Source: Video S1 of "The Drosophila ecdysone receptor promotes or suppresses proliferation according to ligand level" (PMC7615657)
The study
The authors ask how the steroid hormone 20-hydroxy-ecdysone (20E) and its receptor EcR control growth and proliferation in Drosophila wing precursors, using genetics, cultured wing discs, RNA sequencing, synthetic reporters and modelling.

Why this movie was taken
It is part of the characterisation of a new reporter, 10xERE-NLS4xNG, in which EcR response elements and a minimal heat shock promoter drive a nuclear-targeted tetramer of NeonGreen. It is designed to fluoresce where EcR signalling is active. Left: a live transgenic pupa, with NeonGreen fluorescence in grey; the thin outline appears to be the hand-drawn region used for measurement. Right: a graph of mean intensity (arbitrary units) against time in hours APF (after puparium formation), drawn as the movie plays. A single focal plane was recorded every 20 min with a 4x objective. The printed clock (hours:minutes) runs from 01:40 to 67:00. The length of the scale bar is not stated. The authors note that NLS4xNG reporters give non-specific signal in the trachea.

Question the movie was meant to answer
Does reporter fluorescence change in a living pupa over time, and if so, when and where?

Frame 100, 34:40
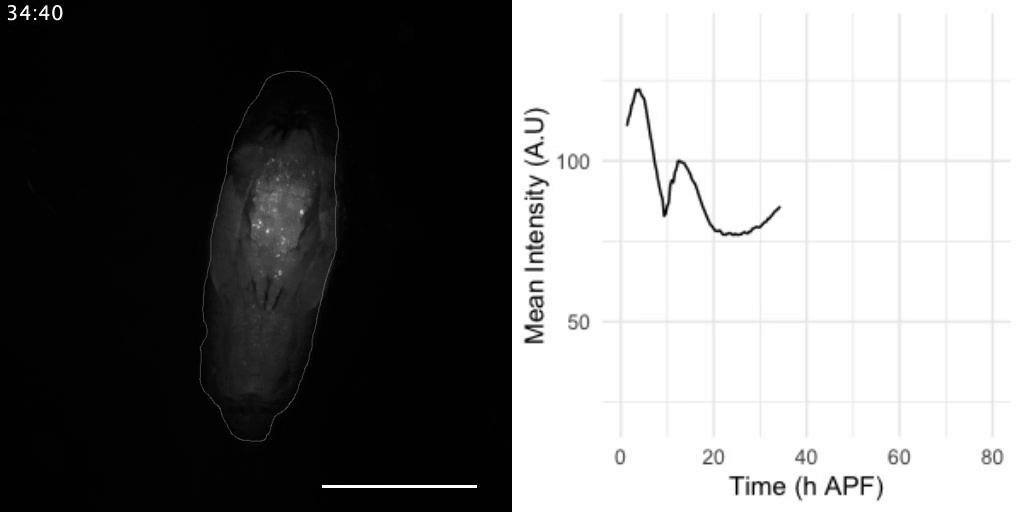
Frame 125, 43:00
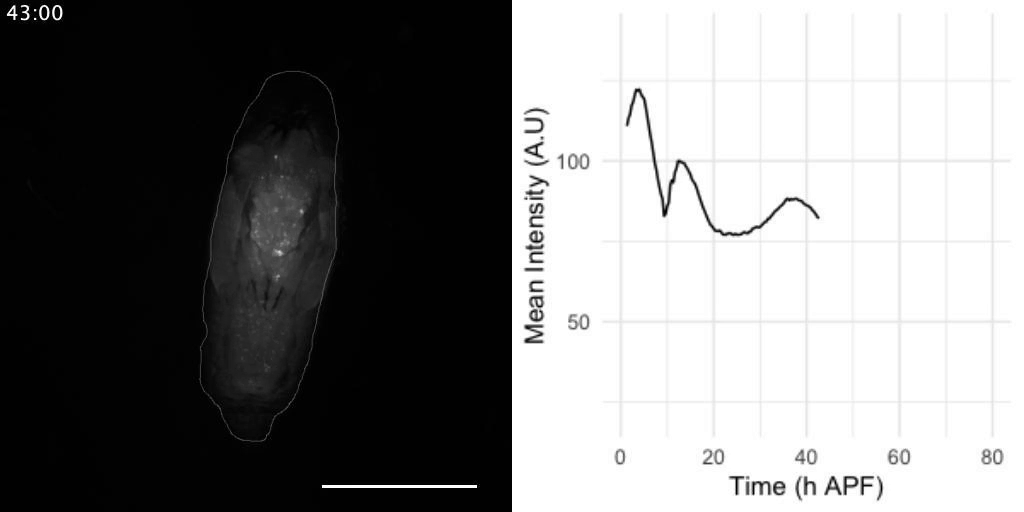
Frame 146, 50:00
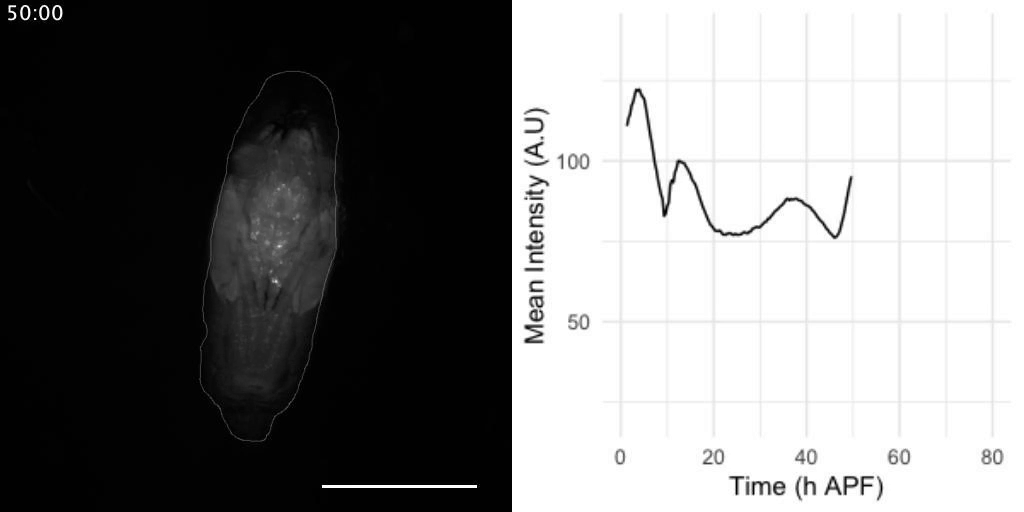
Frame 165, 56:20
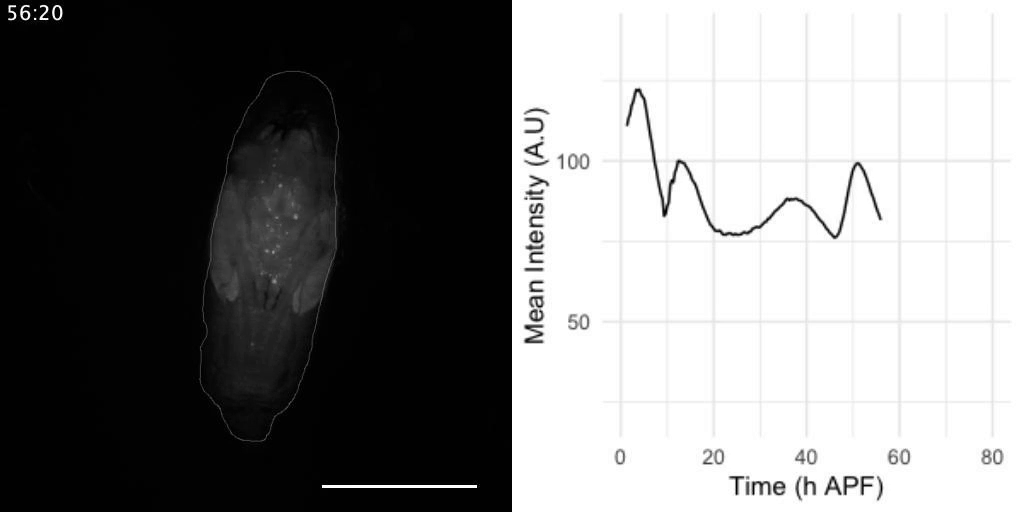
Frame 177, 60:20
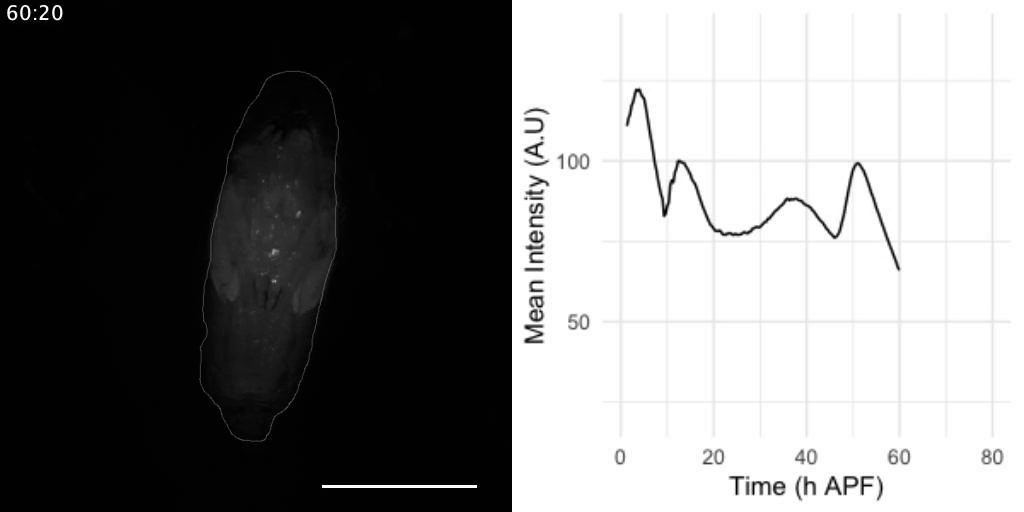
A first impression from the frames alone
A steep fourth reporter wave lights the appendages and thorax but not the abdomen as a whole. Seen: the graph turns at about 76 (46:20), reaches about 95 by 50:00 and crests near 99 at about 51 h. The wings change from barely visible to clearly outlined blades, while mean abdominal signal does not rise and outlines stay put. Established: three large 20E pulses (pupariation, prepupal, pupal) are expected by then, and titre is generally described as declining here; my notes cite only a smaller reported peak near 48 h. Inference: either a minor late pulse is read strongly by tissues competent for it (more EcR, hormone import or local 20E conversion, or less hormone breakdown), or EcR is derepressed without much hormone. A burst confined to appendages and thorax could mark a stage switch in adult cuticle or wing differentiation. Transient cuticle autofluorescence or a change in optical clarity is not excluded.

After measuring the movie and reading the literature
Late hormone-reporter surge lights wings, not abdomen
In the one fly pupa filmed, a fluorescent reporter of steroid-hormone receptor activity nearly doubled in both wings and the mouthparts about two days into metamorphosis, beginning slightly earlier in the head, while most of the abdomen kept fading.

Two limits come first. The regional pattern rests on one pupa, and no control shows that the ecdysone receptor drives this wave: the mutated-element and dominant-negative tests I found are all in larval discs.

What is seen is clear. A pupa carrying an ecdysone-receptor reporter brightens four times, and the last time, at 46-52 h after puparium formation, the two wings nearly double. Divided into small tiles, all 72 wing tiles rise, 70 of them by more than 30%. In the abdomen 94 of 100 tiles do not rise by more than 5%; six rise slightly, none above 1.15-fold. The abdomen is not blind to the method, since all 100 tiles rise in the preceding wave, when the wings change little. Mouthparts rise 1.9-fold; eyes, central thorax and the strip near the legs rise only 1.2-1.3-fold, partly perhaps from glare. I found no drift, saturation or lamp step, and the signal summed over the whole wing rises 1.84-fold, which folding should not cause.

There is also an order. The eyes are about an hour ahead of the wings at every level tested, and the base of each wing leads its distal half by about half an hour. The tips are not last, so this is not a clean sweep, and the lags are one to three frames.

The source paper plots the timing only. Its supplementary figure shows the late peak in every distinguishable curve, roughly ten pupae, as whole-body averages. The text says only that the pattern mimics hormone dynamics. The other two movies are larval discs.

The best account is a receptor response in disc-derived tissue, permitted by a minor hormone pulse and gated by local stage. The nearest paper I opened cites a small ecdysteroid peak at 48 h, places the wing's change from envelope to epicuticle at 42-52 h, notes that the abdomen develops later, and says no matching spatial variation in ecdysone level was known. Its wing RNA shows HR4, a known ecdysone-responsive gene, far higher at 52 h. What remains new is the regional map and order of the response.

Against this, the hormone is described as generally declining by then, the abdomen never shows a delayed wave of its own up to 67 h, and the reporter misfires in trachea even with mutated elements. Another activator in cuticle-making epithelium is therefore the main rival. A thin abdominal epidermis beneath bright tissue could also be missed. The deciding test is a mutated-element pupa and receptor loss in one wing compartment, filmed over 44-56 h.

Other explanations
1. EcR-independent activation (about 28%): another nuclear receptor on these elements (e.g. DHR38/USP or FTZ-F1 class; from general knowledge, untested), or non-specific expression of the NLS4xNG cassette in cuticle-secreting epithelium.
For: coincides with a cuticle layer change; tracheal misfiring persists even with mutated elements (Fig. S6B legend).
Against: discs carrying the mutated-element silencer reporter are dark outside such spots (Fig. 5B); a 48 h ecdysteroid peak is reported. These controls are larval and carry an added silencer.

2. Body-wide response with the abdominal part hidden or delayed (about 12%).
For: abdomen develops later; it decays more slowly at 54-60 h (-0.027 against -0.066 per h); 6 of 100 tiles rise slightly.
Against: abdomen matches its extrapolated decline within 2% at 48-52 h; no late rise in 100 tiles; all 100 detect the previous wave.

3. Cuticle autofluorescence (about 5%).
For: cuticle is being laid down; no non-transgenic control.
Against: integrated wing signal climbs to 1.84 and falls to 0.63 of its start by 67 h.

4. Optical clearing, folding, focus or display change (about 5%).
For: front-of-head sharpness rises; wings fold near this stage.
Against: integrated wing signal rises within a fixed outline; no drift or background step; the abdomen moves the other way in the same frames.

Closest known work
NEAREST OPENED: PMC4883753, Sobala & Adler 2016. Same: cites Handler's minor 48 h ecdysteroid peak; wing gene expression changes between 42 and 52 h; HR4 highest at 52 h; abdomen later than thorax. It says the authors know of no evidence for matching spatial variation in ecdysone levels. Differs: RNA from wings only; no reporter, no comparison between body regions. Left as new: a regional map and order of the reporter response in one living pupa (response, not hormone level).

Others:
- PMC7615657 (opened, source): whole-pupa time course only.
- PMC5155522, Guo et al. 2016 (opened): waves of ecdysone targets in pupal wing; titre graph stops at 44 h.
- PMC5936066 (opened): EcR-B1 spreads as a wave in the optic lobe and is lost near 48 h; spatially staged receptor in another tissue.
- PMC10925115 (abstract only): local EcR activity and ecdysone synthesis in wounded larval discs.
Lavrynenko et al. and Handler 1982 were not found in the open collection.

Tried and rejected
- Drift, duplicates, jumps, saturation, lamp change: none found.
- Focus: abdominal texture flat; front-of-head sharpness rises and remains unexplained.
- Folding: integrated wing signal still 1.84x.
- Delayed abdominal wave: 0 of 100 tiles rise at 58-62 h.
- A clean sweep to the wing tip, claimed in my first draft: withdrawn, because the tips are not last.
- A noise ratio of 'more than 200' in my first draft: corrected to about 150 or more.
- Extraction of the printed graph line was crude (r = 0.77); trough-to-peak ratios used instead.
- Decay-corrected curves in a check assume one loss rate; a check repeats the order with each box's own rates.
- Ten literature searches found no report of this spatial pattern.

